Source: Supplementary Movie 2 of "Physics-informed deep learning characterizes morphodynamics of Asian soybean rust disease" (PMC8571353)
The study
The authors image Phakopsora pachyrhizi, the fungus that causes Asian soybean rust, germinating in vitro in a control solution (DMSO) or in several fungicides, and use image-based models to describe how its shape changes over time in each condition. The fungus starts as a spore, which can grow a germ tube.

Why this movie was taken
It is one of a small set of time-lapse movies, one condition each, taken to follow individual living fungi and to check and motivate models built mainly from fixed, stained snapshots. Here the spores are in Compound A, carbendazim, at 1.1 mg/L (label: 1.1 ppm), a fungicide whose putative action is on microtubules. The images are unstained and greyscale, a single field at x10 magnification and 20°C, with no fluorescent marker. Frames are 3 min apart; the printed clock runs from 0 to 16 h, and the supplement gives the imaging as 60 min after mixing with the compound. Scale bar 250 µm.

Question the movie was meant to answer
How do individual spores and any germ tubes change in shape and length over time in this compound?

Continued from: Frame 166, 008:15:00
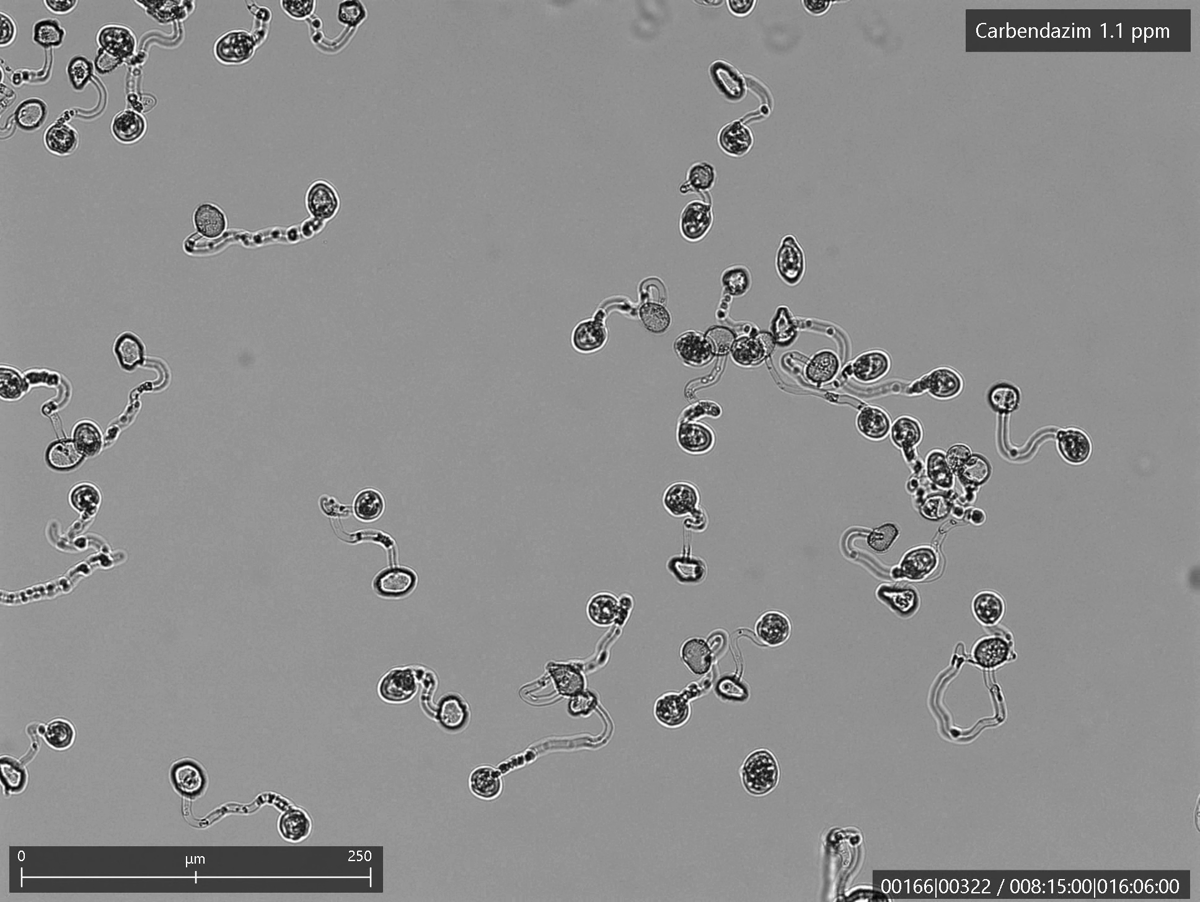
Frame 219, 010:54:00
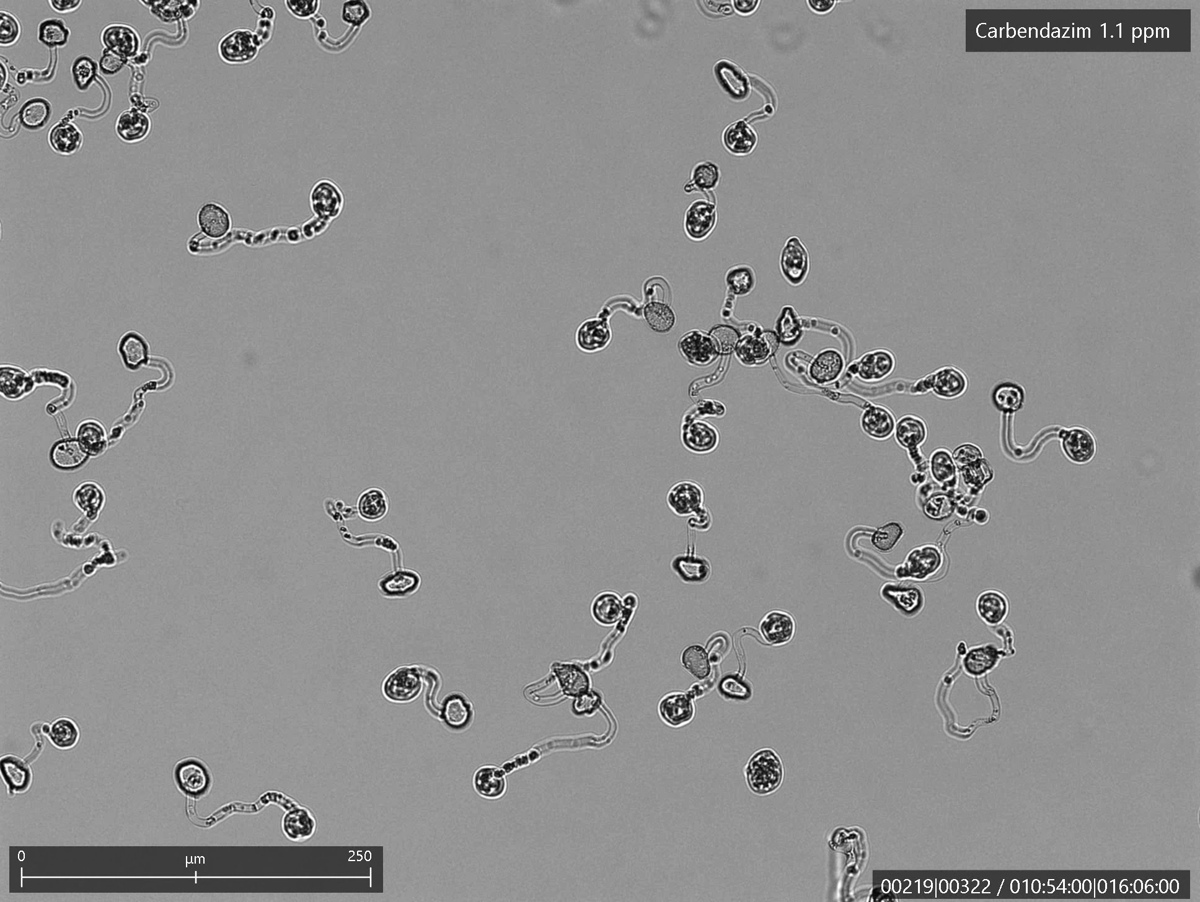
The germinated fungi are no longer growing. The spent spores and tubes behind the terminal bodies keep losing turgor, while most of the bodies stay full. In the lower-right looping fungus, the collapse is fast: just before 10:00 the vacuolate contents of the spore change, dark plugs shift along its tube, and within about one three-minute interval the wall shrinks and creases. The adjoining tube narrows at the same time. The moving plugs suggest that a sudden loss of pressure ran through connected, spent compartments, though what triggered it is not visible. Its terminal body stays round and filled, so it was probably sealed off. One pale, rounded spore in the right-hand cluster also crumpled, between about 8:40 and 9:00.

The long tube entering from the left edge was beaded and by about 9:10 is mostly clear, with dark material packed near its fork and little changed since. Its last cytoplasm therefore moved forward, at least in part, rather than simply fading in place.

Terminal bodies remain dense, but several hold coarser pale inclusions and a few look slightly angular or smaller. That could be vacuolation, lipid coalescence or early decline. None has put out a new process, perhaps because there is no leaf to penetrate, so a carbendazim effect cannot be inferred. Three spores remain dense and ungerminated.

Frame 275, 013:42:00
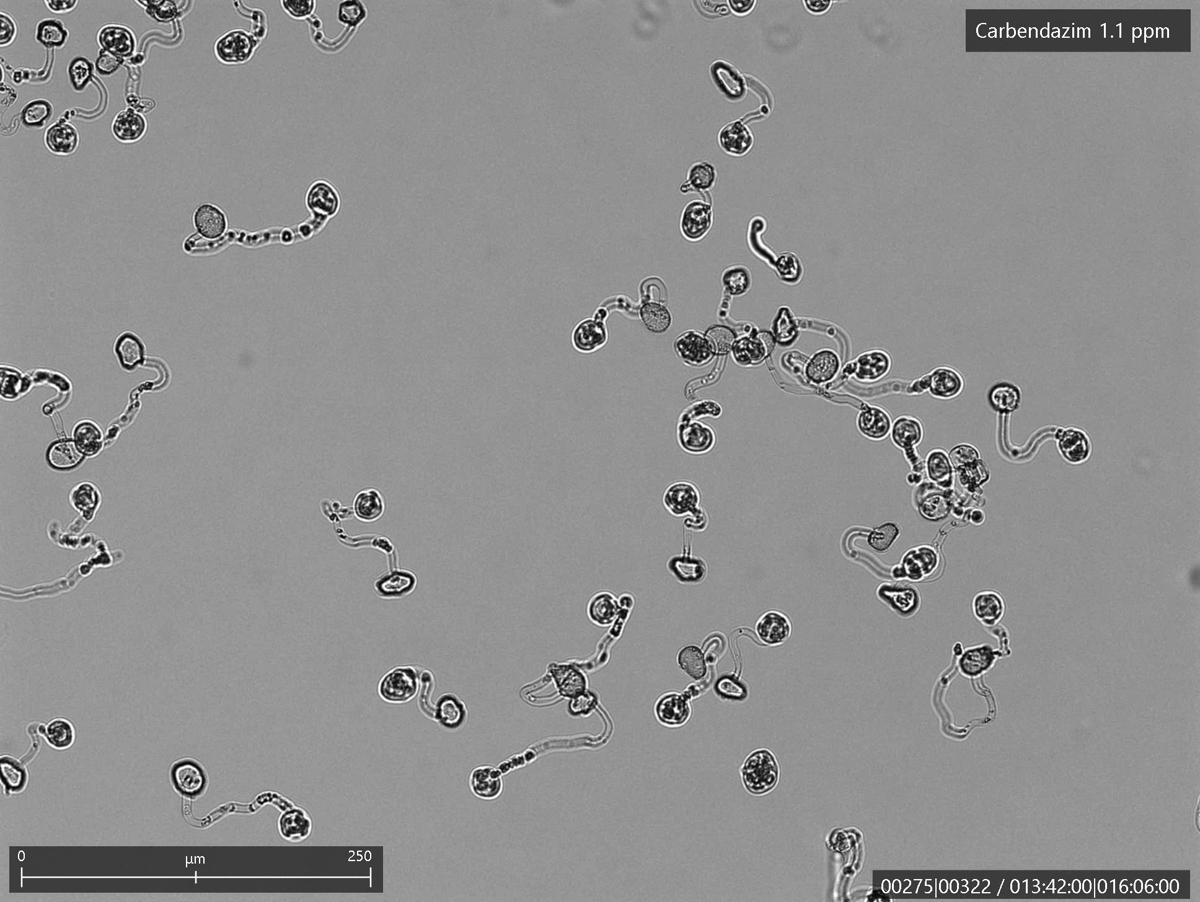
One dormant spore has finally germinated, about twelve hours after its neighbours. The lemon-shaped spore above the central cluster, which had already gained a pale inclusion at one end, pushed out a lateral bud at about 12:15. It now bears a curved, unbranched tube about 35-40 µm long. Growth averaged roughly 0.5 µm per minute, close to the early pace of the other tubes, so long exposure to carbendazim has not obviously slowed it. Its tip has nearly stopped over the last several minutes and is becoming rounded, with no spore-sized terminal body yet. The spore looks rounder and smaller mainly because it rolled between about 13:00 and 13:15, perhaps levered by its tube, although volume moving into the tube may contribute.

Its earlier lack of outgrowth was therefore delay, not death or permanent arrest. Polarity can still be established, though whether the drug caused the delay or shortened the tube is unknown.

Most other fungi hardly change: terminal bodies stay filled and put out no process, and spent spores stay pale or folded. Beside the crumpled fungus in the right-hand cluster, however, a thin chain of pale globules has appeared since about 12:10 and is now roughly 13 µm long. It could be extruded material, a thin outgrowth or small foreign cells; the images do not tell. Two spores, in the central cluster and near the bottom, remain dense and ungerminated.

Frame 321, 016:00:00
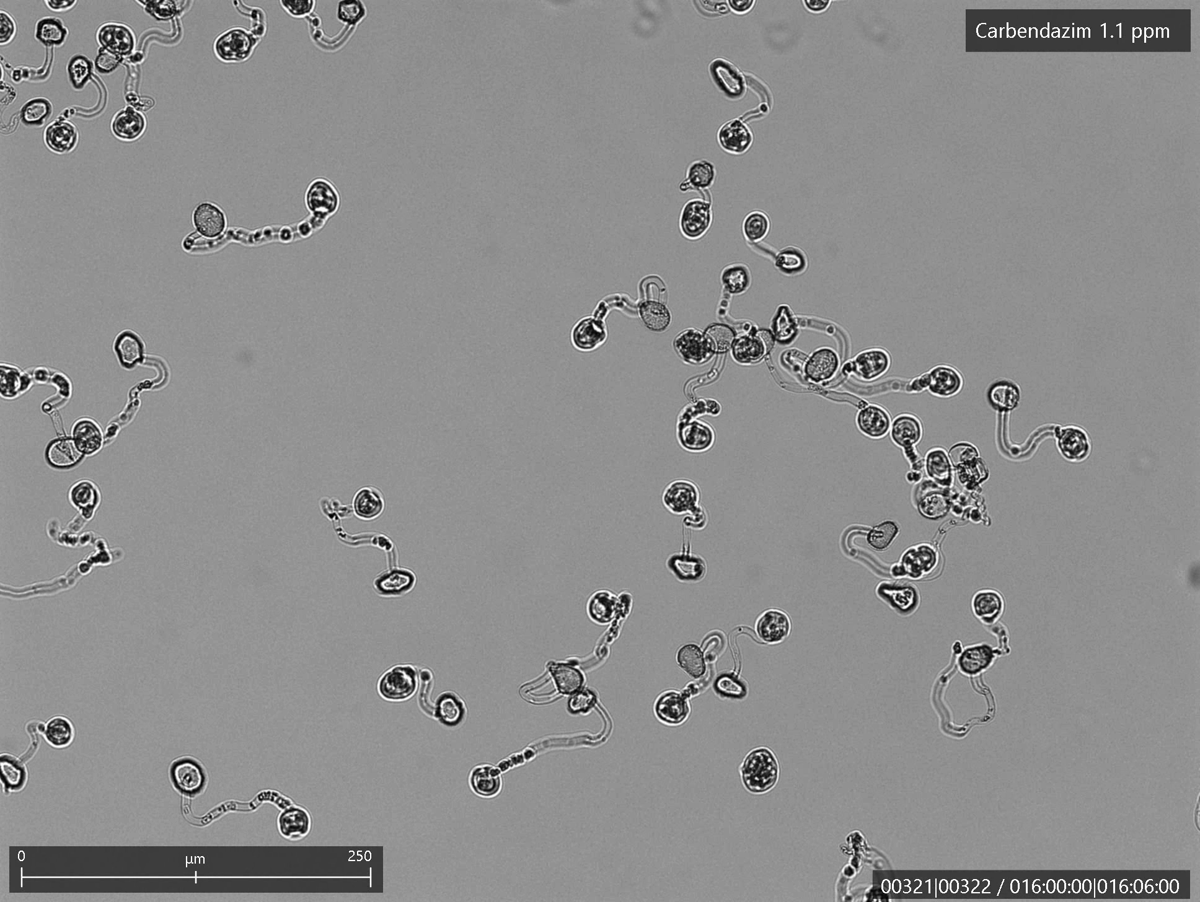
The late-germinating spore has completed the same developmental sequence as its neighbours. Its tip was visibly swelling by about 13:50 and was near full size by about 14:20, almost in place. The tube behind then cleared in beads and was empty by about 15:00, while the spore became smaller and pale-centred. Elongation therefore gave way to isotropic growth and forward movement of cytoplasm, with the whole sequence from bud to filled body taking under three hours. The granular body, about 17 µm wide, is probably an appressorium, smaller than the usual 19-24 µm, perhaps because less cytoplasm was available. Even after prolonged carbendazim exposure, this sequence can run to completion, although normal nuclear behaviour cannot be inferred.

Elsewhere little develops. In the right-hand cluster, the chain of pale globules beside the crumpled fungus has slowly lengthened to about 25 µm and now lies across a small dark rounded end, which itself persists. Its nature is unknown. The coiled tube at the bottom edge abruptly changed position at about 13:50, so its new clumped outline reflects movement first; loss of pressure may have caused it, but lysis is not shown. Most terminal bodies stay filled without new processes, and two spores, in the central cluster and near the bottom, remain dense and ungerminated.

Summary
Each spore selects a growth site, sends out a germ tube by tip growth, then moves its cytoplasm forward into a swollen terminal body, probably an appressorium. Many spores were already budding at 0:00, and after a faster first interval the pegs grew straight at about 0.5-0.7 µm per minute, much as in the DMSO movie. From about 0:45 tips paused and restarted at sharp angles, so by 2:54 the longest tubes were zigzag, about 130-150 µm, and many had swollen tips. By 5:30 most fungi had dense bodies 19-24 µm wide. Several formed them on a new branch behind the old apex, and dark cytoplasmic beads were stranded in the tubes. The last such fungi finished by about 7:00. Spent spores then lost turgor and folded, as they also do in DMSO, while most bodies stayed filled to 16:00 without new processes. One dormant spore budded at about 12:15 and had its own filled body by about 15:00; two dense spores never germinated. Carbendazim at 1.1 ppm therefore did not prevent polarity, elongation, forward transport or terminal swelling, but growth direction was disturbed relative to DMSO. Actin and turgor may suffice for extension, with microtubules steering it, or microtubules may be only partly inhibited.

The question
Largely answered. Buds become straight pegs by 0:09, zigzag tubes by about 1:15-2:54, and emptied tubes with filled bodies by 5:30-7:00; later change is mainly wall collapse and one late spore that made a tube about 35-40 µm long and then a body. Compared with the DMSO movie, early growth rate, the range of traced tube lengths (about 40-150 µm) and the final body are similar. The differences are sharp, reversing bends, side branches that replace the tip, and beaded rather than clear tubes. There is one movie per condition, some tubes cross, loop or leave the field, and microtubules are not imaged, so these differences fit the compound's putative target but do not prove it.

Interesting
1. *Tips lose direction but not growth.* Traced tubes turn about 120-280° per 100 µm, against about 55-115° in DMSO, and most reverse their curve, which none of the traced DMSO tubes did. In Aspergillus, defects in microtubule-linked tip markers give similar zigzags (PMC2728830). I am confident of the difference between these two movies, less so of the cause. Image tubulin, actin and the apical vesicle cluster, with replicate fields and a dose series.

2. *One spore germinated about twelve hours late.* The sequence was complete, at near-normal speed, with a short tube and a small body. The event is certain; its cause is not. It could reflect dormancy, a self-inhibitor or drug delay. Compare germination-time distributions in DMSO and carbendazim at different spore densities, and after washout.

3. *Spent spores can collapse abruptly while bodies stay full.* In the lower-right fungus, plugs shifted along the tube and the spore creased within about two frames near 10:00, while its body stayed round. I am confident of the timing and moderately so that it is turgor loss with a septum protecting the body. Test with faster imaging, a viability dye, septum staining and osmotic shock.

